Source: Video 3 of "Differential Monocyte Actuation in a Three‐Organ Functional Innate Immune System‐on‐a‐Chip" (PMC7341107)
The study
The authors build a pumpless human chip with cardiomyocyte, skeletal muscle and liver modules in shared serum-free medium. They add THP-1 cells (a human monocyte line) to the medium as an immune component, and test how the system responds to drugs or inflammatory stimuli.

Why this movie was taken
It is one of four movies of THP-1 cells in the systems, on days 1, 3, 5 and 7; the file order makes this day 5. The text refers to undosed control systems. THP-1 cells are added on day 0 at 250,000 per mL. A rocking platform (1 oscillation per min, 1° tilt) drives the medium between two reservoirs through the organ chambers; whether it was rocking during filming is not stated. Single view in ordinary light, with no fluorescent marker mentioned. The dark lines ending in small dots are probably the wires and electrodes of the cardiac microelectrode array; no label confirms this. Bright specks are not identified. Frame interval, duration and scale are not given.

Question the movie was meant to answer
On day 5, where are the THP-1 cells in the chamber, and do they move or stay in place?

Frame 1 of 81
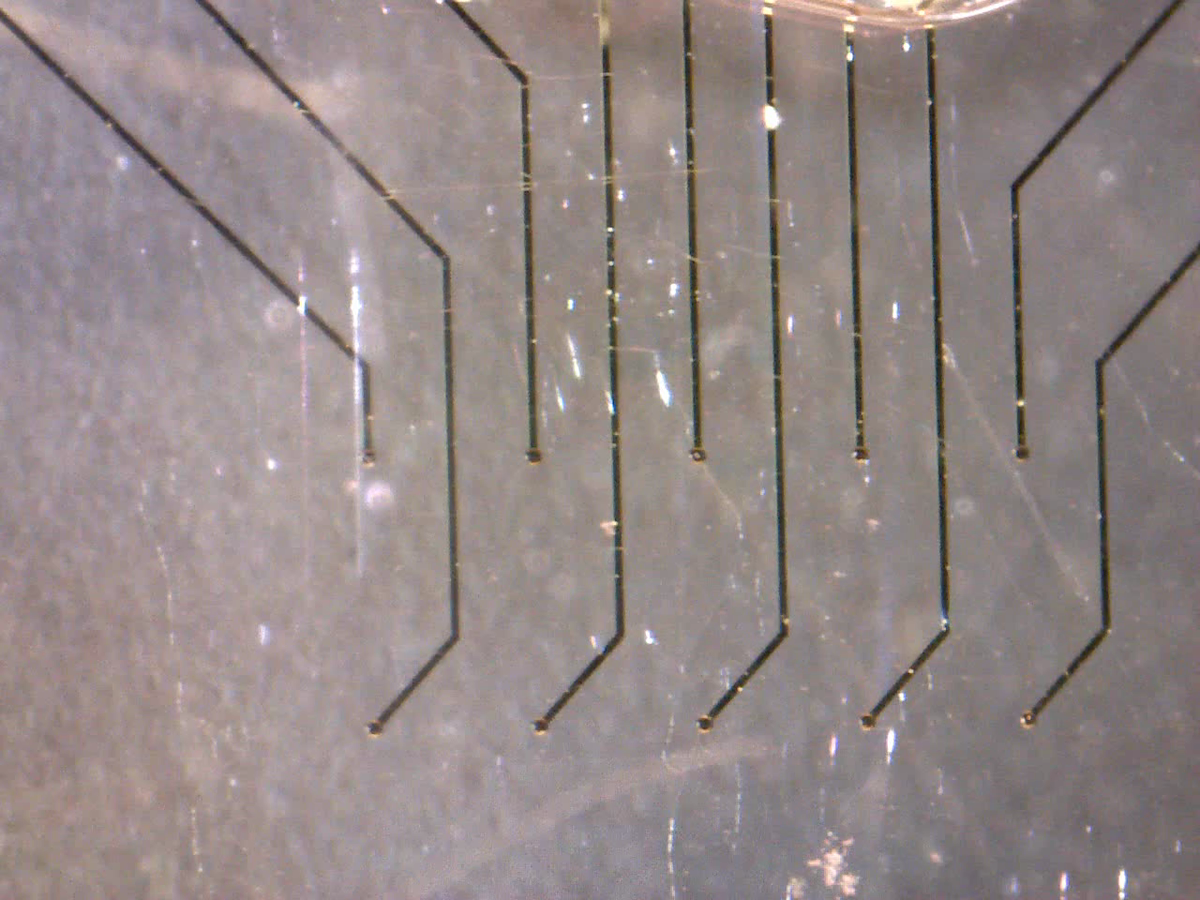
The system is a human chip in which cardiomyocytes, skeletal muscle and liver cells share one serum-free medium, so whatever one tissue secretes or metabolizes can reach the others. THP-1 monocytes, added to that medium on day 0, serve as its circulating immune component. In ordinary culture, undifferentiated THP-1 cells grow in suspension. They attach and spread when driven toward a macrophage-like state, for instance by phorbol ester. If they stay monocyte-like here, gravity-driven flow should carry them through the chambers, while cells that settle or adhere should stay put. This undosed day-5 system therefore tests whether the monocytes remain mobile without a deliberate inflammatory trigger.

The chamber shown is probably the cardiac one, since ten dark leads end in small pads resembling recording electrodes, which would pick up the cardiomyocytes' field potentials. No cardiomyocyte layer or beating can be judged from this one still. Tiny pale points scattered between and over the leads could be single THP-1 cells, and the irregular clump near the lower edge could be aggregated cells or debris. The elongated bright marks may instead be scratches or reflections. Only movement relative to the fixed leads will separate drifting cells from attached ones.

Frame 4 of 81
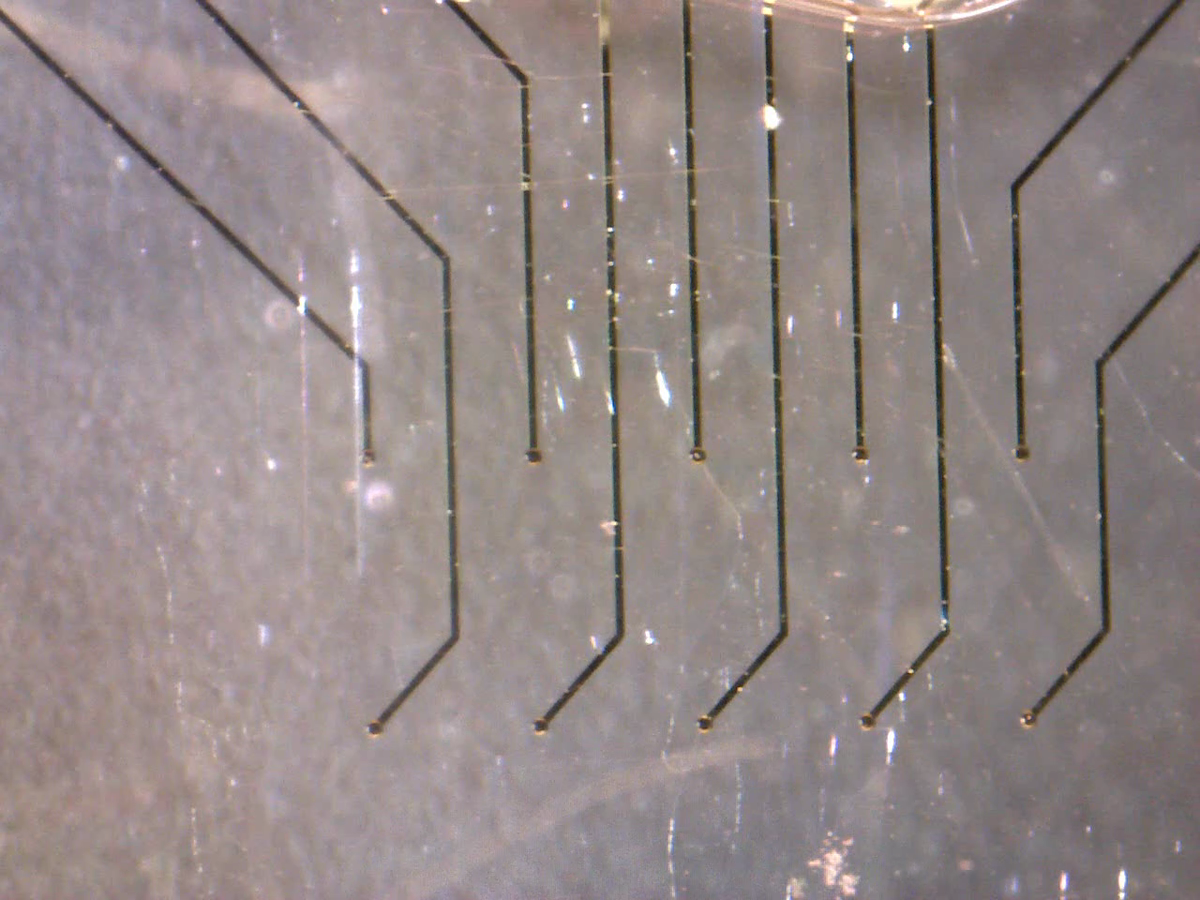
Medium is moving through the chamber and carrying loose material past the fixed electrodes, so at least part of what lies here on day 5 is unattached. The clearest tracer is a small pale particle below the electrode tips. It travels sideways across the gap between two leads at a nearly even pace, roughly one-eighth of the lead spacing per frame. A second pale fragment drifts the same way at a similar speed alongside the lower clump. Two separate objects sharing one fast, smooth path fit passive transport better than crawling. Gravity-driven flow is the likely cause, although rocking during filming is unconfirmed. The first particle is larger than the surrounding points, so it could be a small THP-1 aggregate or shed debris.

The tiny points over the dark leads also change position, with some gone and others newly visible. They are probably single THP-1 cells drifting in suspension, easiest to detect against the dark metal. The elongated marks and the lower clump stay fixed, which favours surface scratches for the marks and leaves the clump either attached or settled.

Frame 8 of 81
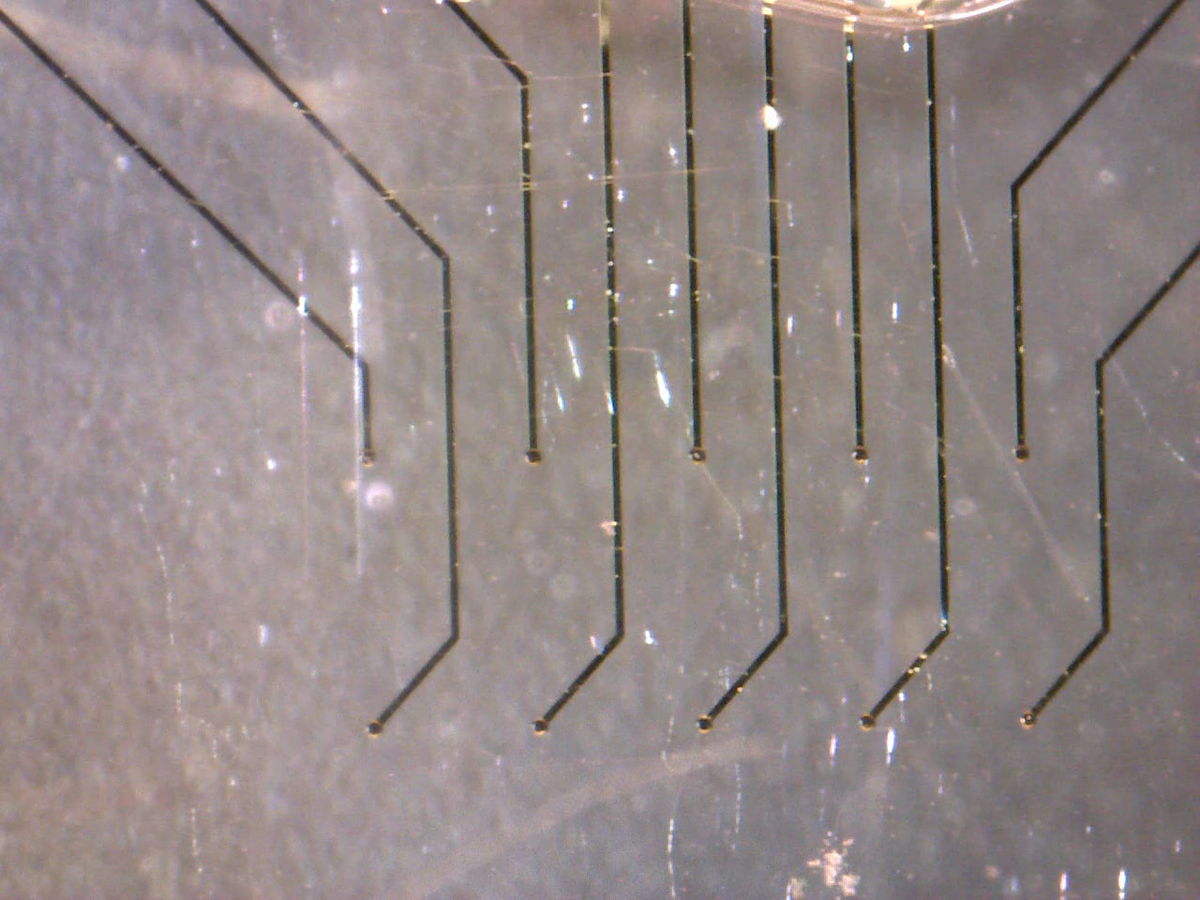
Medium keeps moving the suspended load in one direction and at an even pace. The pale particle in the gap below the electrode tips drifts on toward the neighbouring lead and almost reaches it, with steps as long as before, so the flow over it is steady.

A second pale particle in the same gap does not move. It may be attached, it may have settled on the floor, or it may be a mark on the surface. The points over the leads divide in the same way: some hold their position through the interval, while others appear, most clearly on the outer leads and the angled segment near a lower electrode. Those that appear shift in the same direction as the pale particle.

If these points are THP-1 cells, the day-5 population is mixed, with some drifting and some retained. Retention alone does not show macrophage-like differentiation, because no spreading can be resolved. The lower clump stays in place.

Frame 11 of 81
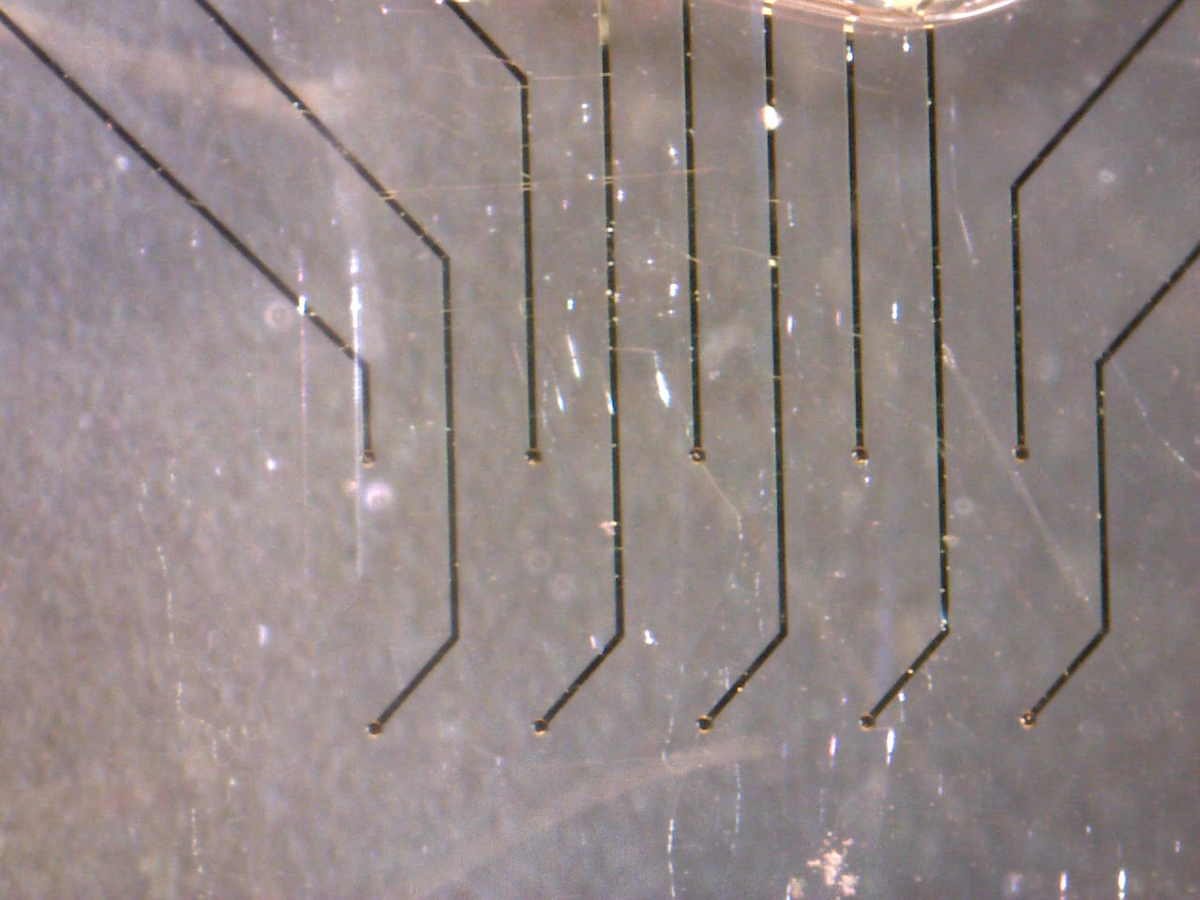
The flow carries the larger pale particle right across a lead without catching it, so this object is unattached and rides in medium above the metal. It reaches the lead's inner edge, lies over the metal two frames later, and is emerging on the far side by the end, keeping the same sideways direction and much the same pace. Steady passage past an edge fits passive transport better than crawling, although its identity as a THP-1 aggregate or debris remains open.

The particle shines strongly over the metal and fades again beyond it, so contrast explains much of the coming and going of points on the leads. Drifting THP-1 cells could similarly become conspicuous only while crossing. A bright point newly seen on a neighbouring long lead, and the loss of bright points from an angled segment, fit this turnover.

The second pale particle and many lead points again hold position, supporting a retained fraction, whether settled cells, adherent cells or fixed surface marks.

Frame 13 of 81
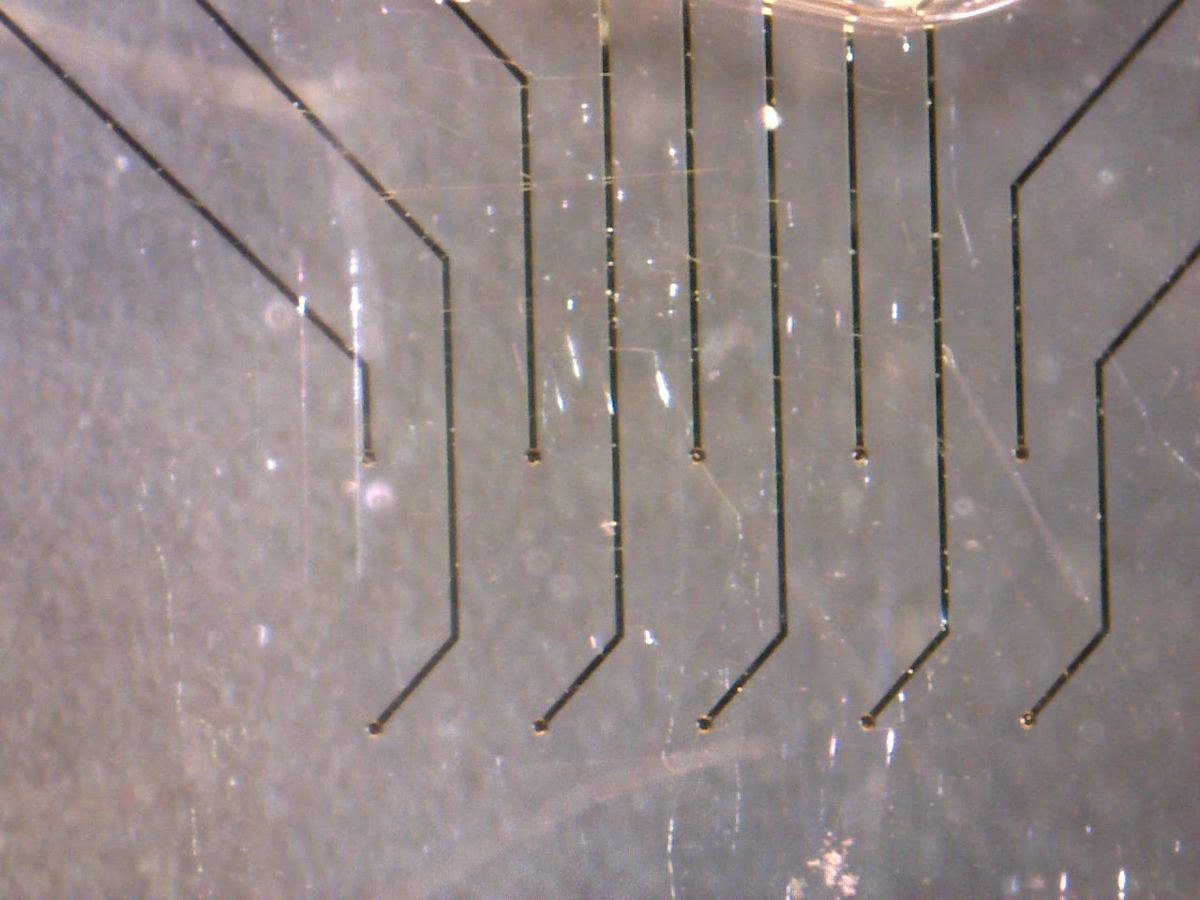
The medium is still carrying unattached material in the same sideways direction. The larger pale particle, having cleared the lead, now sits well into the next gap, and its second step is somewhat longer than its first. It neither stalls nor turns back beyond the metal, so passive drift remains the best reading and the flow has not reversed.

The smaller suspended particles, probably single THP-1 cells, also keep turning over. The bright point that had appeared on a neighbouring long lead shifts toward that lead's far edge, then disappears, as expected if a cell drifts off the dark metal and loses contrast. Meanwhile, a point on the lead two places over grows brighter, and another appears on the short lead between them. Matching arrivals and departures argue for transport past the electrodes rather than adhesion and accumulation there.

The smaller pale particles in the gap hold position, so the retained fraction persists within reach of the same flow.

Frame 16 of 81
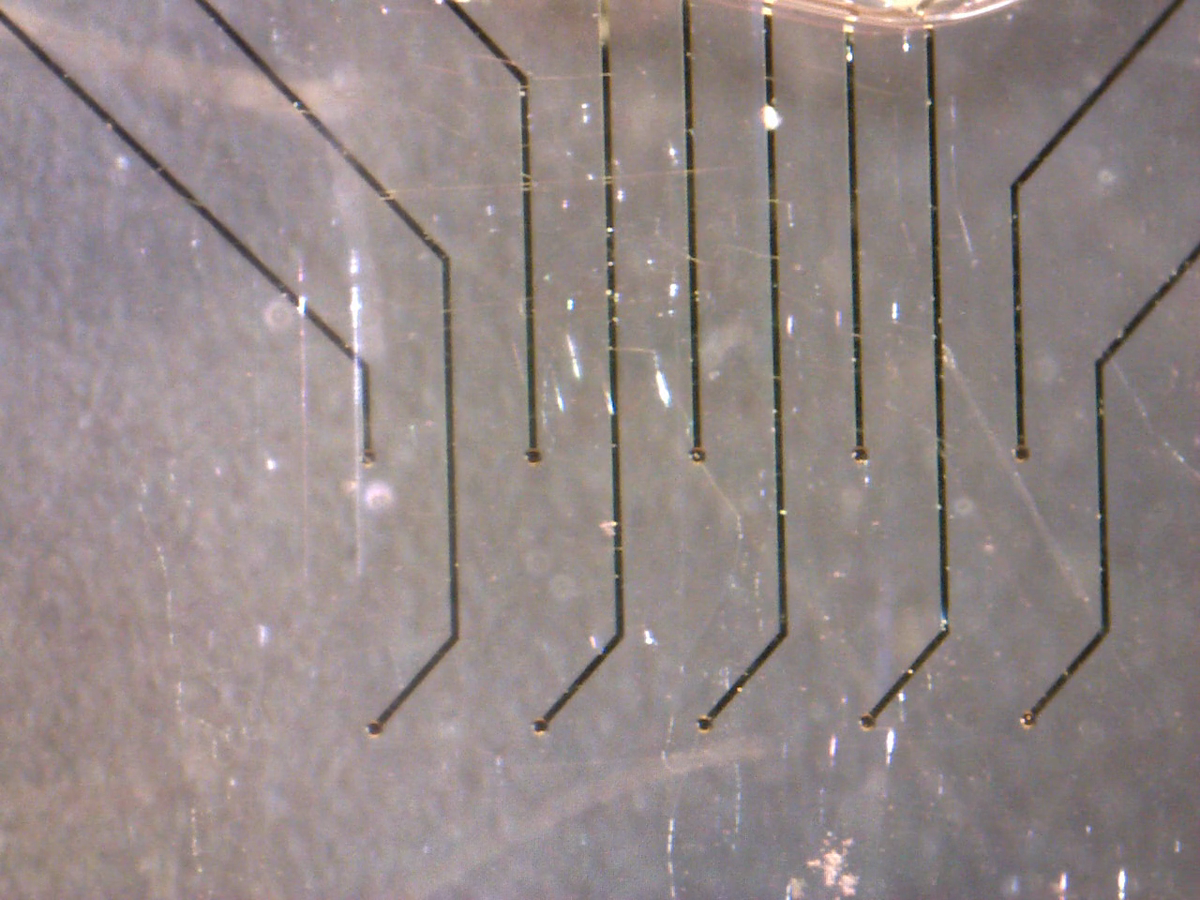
The flow is still one-directional and keeps exchanging loose material over the electrodes. The larger pale particle moves farther across its new gap in the same sideways sense, still covering about one-eighth of the lead spacing per frame. Its brief lack of movement at the start comes from a repeated picture, so the medium is pushing it evenly and has not reversed.

The probable THP-1 cells show the turnover more directly this time. On the short lead, a bright point moves from one side of the metal toward the other, then vanishes. The point that had brightened on the adjacent long lead disappears too. Meanwhile another becomes bright lower on the long lead to the other side, and shifts across it in the particle's direction. These crossings argue against simple flicker and fit suspended cells being carried by, rather than monocytes crawling over the surface.

Other points hold their place, notably one on the outermost long lead, so a retained fraction remains, but nothing shows whether it consists of attached cells.

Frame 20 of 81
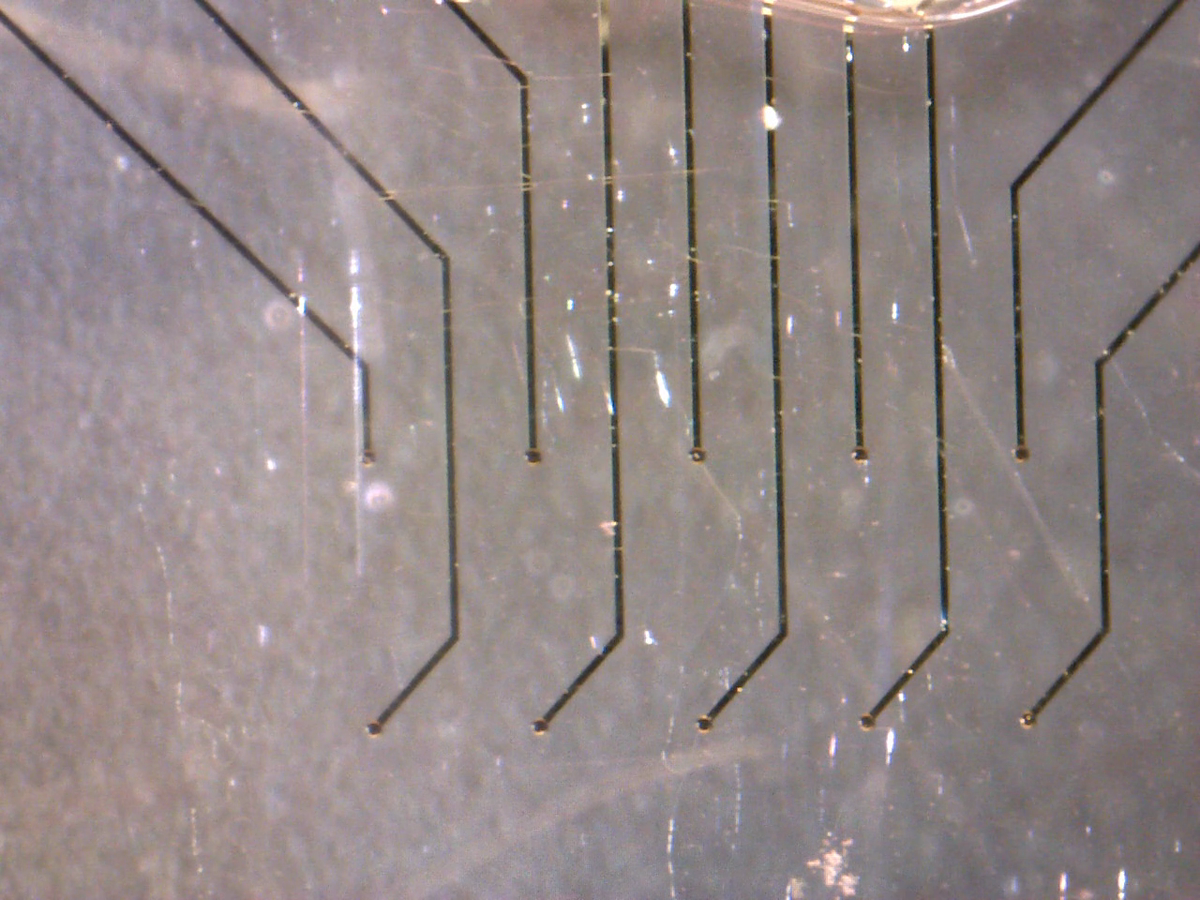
The suspended population keeps exchanging over the electrodes, but its members travel at different rates, as expected where flow is slower near the chamber floor. The larger pale particle keeps its pace, about one-ninth of the lead spacing per frame, while most small points move at a third of that or less. The bright point last seen crossing a long lead is gone one frame later. Others then show briefly higher on the next long lead and are lost by the end. On the angled part of the outermost lead, a point that appears early is still shifting over the metal, and another shows near the bend by the end. These are probably single THP-1 cells at different heights. A slow cell crossing an angled lead obliquely has more metal to pass over, so a longer stay there does not establish adhesion.

I see no reversal of flow. A smaller pale particle in an earlier gap and many lead points stay put, leaving the retained fraction unchanged. Because no spreading or crawling is resolved, passive transport still explains the visible movement.

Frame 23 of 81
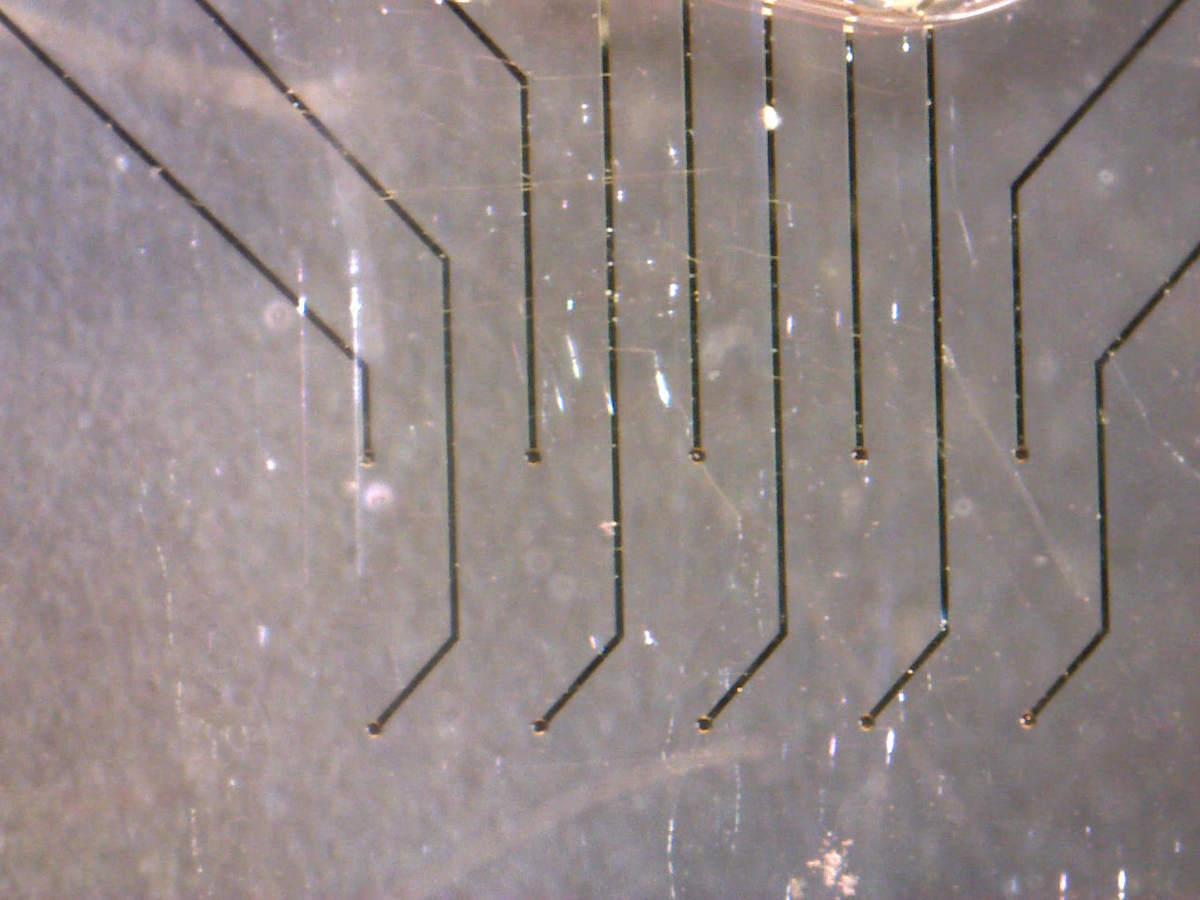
The flow carries another probable THP-1 cell across the outermost long lead, and the whole crossing can be followed this time. A bright point appears just below the bend, at the lead's inner edge. One frame later it lies over the metal, and by the end it has reached the outer edge and dimmed. This ordered shift, in the same sideways direction as the larger pale particle, is transport rather than flicker, and the cell neither stops nor spreads on the electrode wire.

The larger particle keeps moving toward that lead in even steps, two to three times as long as the small cell's. The two objects share a direction but not a speed, as expected if the larger one rides higher in the medium, where flow is faster, and the small cell lies nearer the floor; their heights are not measured. Many points on the leads, the smaller pale particle and the lower clump stay put, so some material remains settled, attached or part of the surface while suspended material passes.

